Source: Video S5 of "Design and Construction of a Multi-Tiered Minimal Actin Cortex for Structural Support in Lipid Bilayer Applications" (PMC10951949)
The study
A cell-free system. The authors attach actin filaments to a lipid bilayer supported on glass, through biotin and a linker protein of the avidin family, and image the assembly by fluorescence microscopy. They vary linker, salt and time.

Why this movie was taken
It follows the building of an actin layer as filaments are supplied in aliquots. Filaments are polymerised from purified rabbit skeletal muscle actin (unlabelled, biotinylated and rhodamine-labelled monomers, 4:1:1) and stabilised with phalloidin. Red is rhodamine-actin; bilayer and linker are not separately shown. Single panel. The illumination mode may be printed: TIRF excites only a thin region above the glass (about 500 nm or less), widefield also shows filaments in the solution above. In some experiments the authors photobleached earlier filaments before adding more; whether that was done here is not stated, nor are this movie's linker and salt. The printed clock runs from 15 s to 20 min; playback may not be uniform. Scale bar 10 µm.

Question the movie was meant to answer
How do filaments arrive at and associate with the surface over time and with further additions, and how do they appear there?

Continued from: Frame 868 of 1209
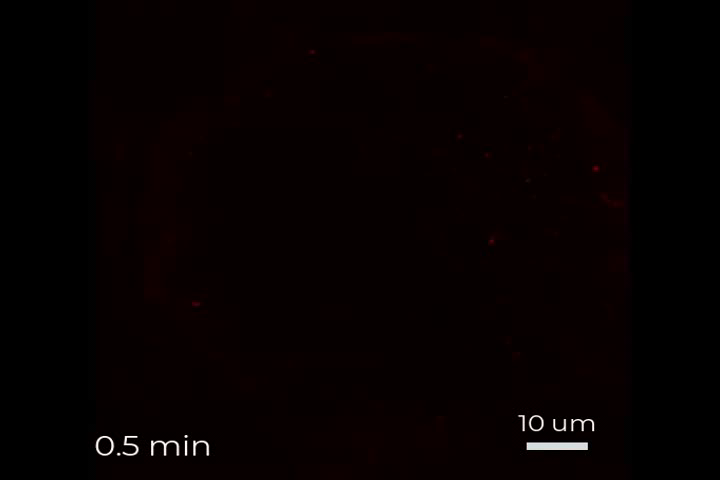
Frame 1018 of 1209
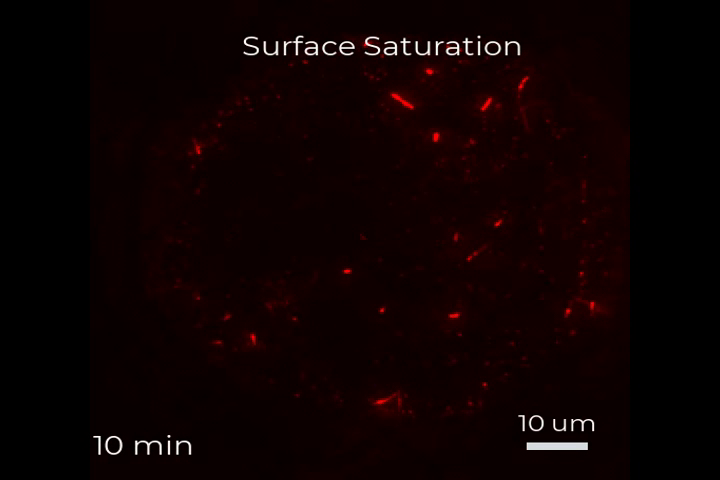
The crowded surface is again sorting visitors from a few keepers. Almost none of the segments bright at 2 min remain at 3, and from 4 to 10 min only about half survive each minute, as in the third round. The brightest right-rim speck at 0.5 min is a short segment at 1 min and gone by 3; several segments seen in mid-layer at 3 min are missing at 5; and an upright one near the bottom holds from 4 to 6 min, then is lost by 8. Most newcomers probably make too few bonds before thermal motion frees them.

Some do become anchored. Near the upper edge, a spot stays put from 5 to 8 min, shows a faint tail at 6, and by 10 is a straight rod about 4 µm long in that direction, as expected of an end-tethered filament whose tail dips to the surface; one image cannot show whether it stays flat. A neighbouring rod loses its tail after 5 min but keeps its place.

With only some twenty clear segments by 10 min, weak retention recurs with a fresh aliquot, supporting shielded tether sites over one poor dose. The left-centre region stays nearly blank; heavier dark actin could explain it, but dimmer illumination could too.

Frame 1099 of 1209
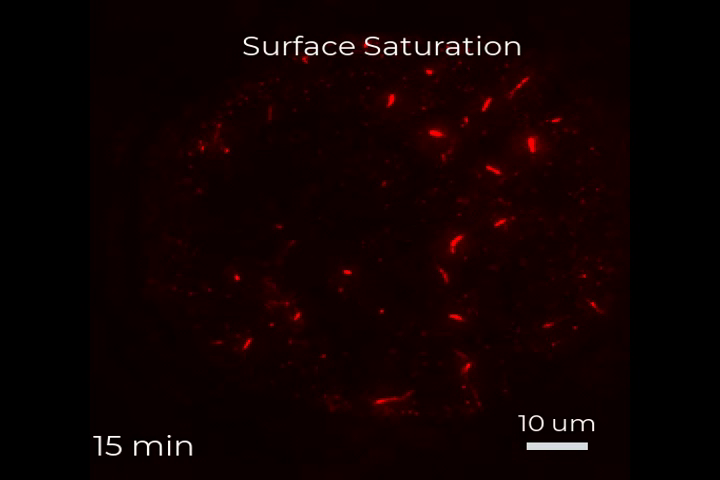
The few filaments this surface keeps are mostly held at one point and swivel there. The upper rod stretched out at 10 min is a short upright segment at 11, still at its old upper-left end. The spot below it turns sideways by 12 min, and the curved filament at upper right swings its tail while its upper end stays put. Right of centre, a filament present by 12 min lengthens by 14 min and bends into a hook by 15, its lower end nearly fixed.

Compact spots that last move only about 0.1 µm from one minute to the next. In another bilayer-bound actin system, individual attached filaments diffuse within the network (PMC7175421), so such steady anchors suggest several bonds clustered at one end, or attachment to the immobile dark actin. The free stretches probably dip in and out of the evanescent field, changing apparent length.

Capture still edges ahead of loss, and roughly seven to nine in ten segments now last a minute: a short rod present by 11 min persists to 15, while the arc near the centre at 11 is gone by 12, and perhaps thirty clear segments are now held.

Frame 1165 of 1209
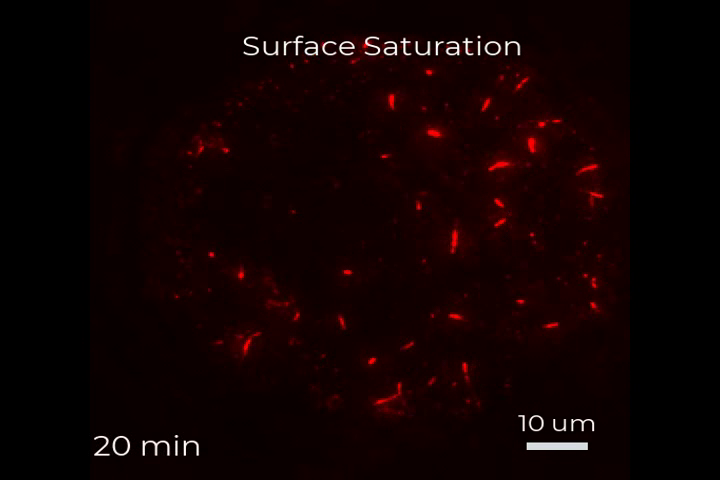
The crowded surface goes on gaining filaments slowly, and most keepers are still held by one end. By 20 min some forty segments are bound, fewer than the third round had by then, but the share lasting from one minute to the next, nearly nine in ten, is about the same. Fewer filaments are therefore being taken on, while those that are held stay about as firmly as in the third round. "Saturation" probably leaves a small and shrinking supply of usable sites, although equal doses are not established.

The filament right of centre unbends from its hook by 16 min, then swings and bows while its lower end stays fixed. Above it, another turns about its left end between 15 and 16 min, then lengthens by roughly 1.5 µm between 18 and 19 min; its tail probably settled into the evanescent field.

Short newcomers below the centre hold from 16–17 min onward. Others fail: the segment under the hook is lost by 16 min, and a long one at the right rim appears only at 16. The left interior stays nearly blank.

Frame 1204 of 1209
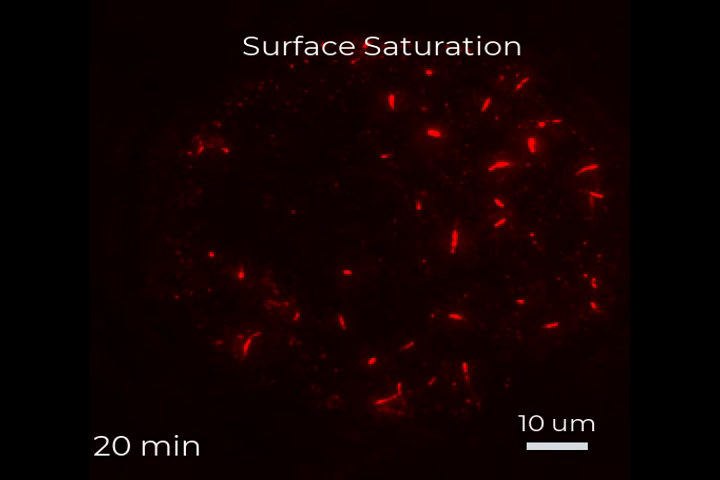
The actin layer shows no change here, and its stillness says nothing about how firmly filaments are held: the clock stays at 20 min and every filament, even those that swivelled between earlier minutes, keeps exactly the same pose, so this is one image held to the end.

The final state is some forty short segments, mostly 1–4 µm, scattered over the right and lower parts of the layer, on top of three rounds of mostly dark actin. Across the movie, the bare membrane captured filaments within seconds and pinned them in place, the second round filled slowly around clusters but held what it caught, and the last two kept few filaments, many by one end. Older actin using up or shielding linker sites is the simplest explanation. Bleaching damage to tethers is less likely as the sole cause, because in another movie of this study a surface bleached twice still captured and held fresh filaments. Unequal aliquots remain possible because neither dose nor the dark layer is visible. "Saturation" is therefore best read as inefficient retention, since the fourth layer was still gaining filaments shortly before the movie stopped.

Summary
Phalloidin-stabilised filaments are captured from solution, probably through biotin–linker bonds to the bilayer; they are not growing on it. The clock restarts with each aliquot. In round one, the nearly bare membrane at 15 s held a few dozen filaments at 30 s and well over a hundred by 60 s. They stayed in place, some as bent arcs and rings, while landing slowed but continued through 11 min. After bleaching, round two took up to 9 min to pass a hundred segments, at a fairly steady pace. It filled unevenly around a star-shaped hub and an upper tangle, yet nearly every segment lasted from minute to minute. In round three about half of the early segments vanished each minute, but roughly a hundred segments and specks stood out by 30 min. Round four began with about half a dozen specks, lost early arrivals just as readily, and reached some forty segments by 20 min, many swivelling about one end. Older, bleached actin probably uses up or shields linker sites, although that dark layer cannot be seen.

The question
The movie answers this partly. It shows how filaments arrive: they land rapidly, already long and firmly held, on bare membrane (frames 10–34), then more slowly, in clusters but still firmly (235–469), then as brief visitors and a few, often end-held, keepers (499–841, 868–1165). They first appear as specks, dashes or whole segments, and later arrivals are mostly short. In two other movies of this study, filaments standing well above the glass show only as specks or short pieces in TIRF, so some short late segments may be ends of longer filaments. Arrival slows in round two, whereas retention falls only from round three; filaments still accumulate, so "saturation" is not an absolute stop. The movie does not establish why. Dose, mixing, linker and salt are not given, bonds and bleached filaments are invisible, image brightness differs between rounds, and sampling is uneven. Bleaching alone is an unlikely cause: in another movie of the study a twice-bleached surface kept about nine in ten segments between images. The same movie's 1 M KCl stage, captioned as sterically prohibited binding, kept only about half, much like the early minutes of rounds three and four.

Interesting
End-held filaments swivel about anchors that stay nearly fixed for minutes (rounds three and four); one anchor was a lone spot before its filament appeared. The swivelling is clear; attachment to immobile dark actin, or several clustered bonds, is a guess. Two-colour aliquots without bleaching would show what lies under each anchor, and bilayer FRAP would test whether lipids there are mobile.

In round two, new actin gathers around a fixed star-shaped hub that began as a single rod. Clustering is fairly certain; its cause is not. Filaments may join through free linker arms, or pre-formed clumps may settle. Later rounds show no clear preference for the old hubs. Blocking free linker sites with biotin before the second aliquot, and imaging the stock alone, would separate these.

First-round filaments keep strained arcs and rings for minutes. This suggests that many bonds resist filament stiffness even on a fluid bilayer, with moderate confidence, since defects or surface sticking could also pin them. Lowering the biotinylated-actin fraction should let curves relax, and omitting linker would reveal nonspecific sticking.

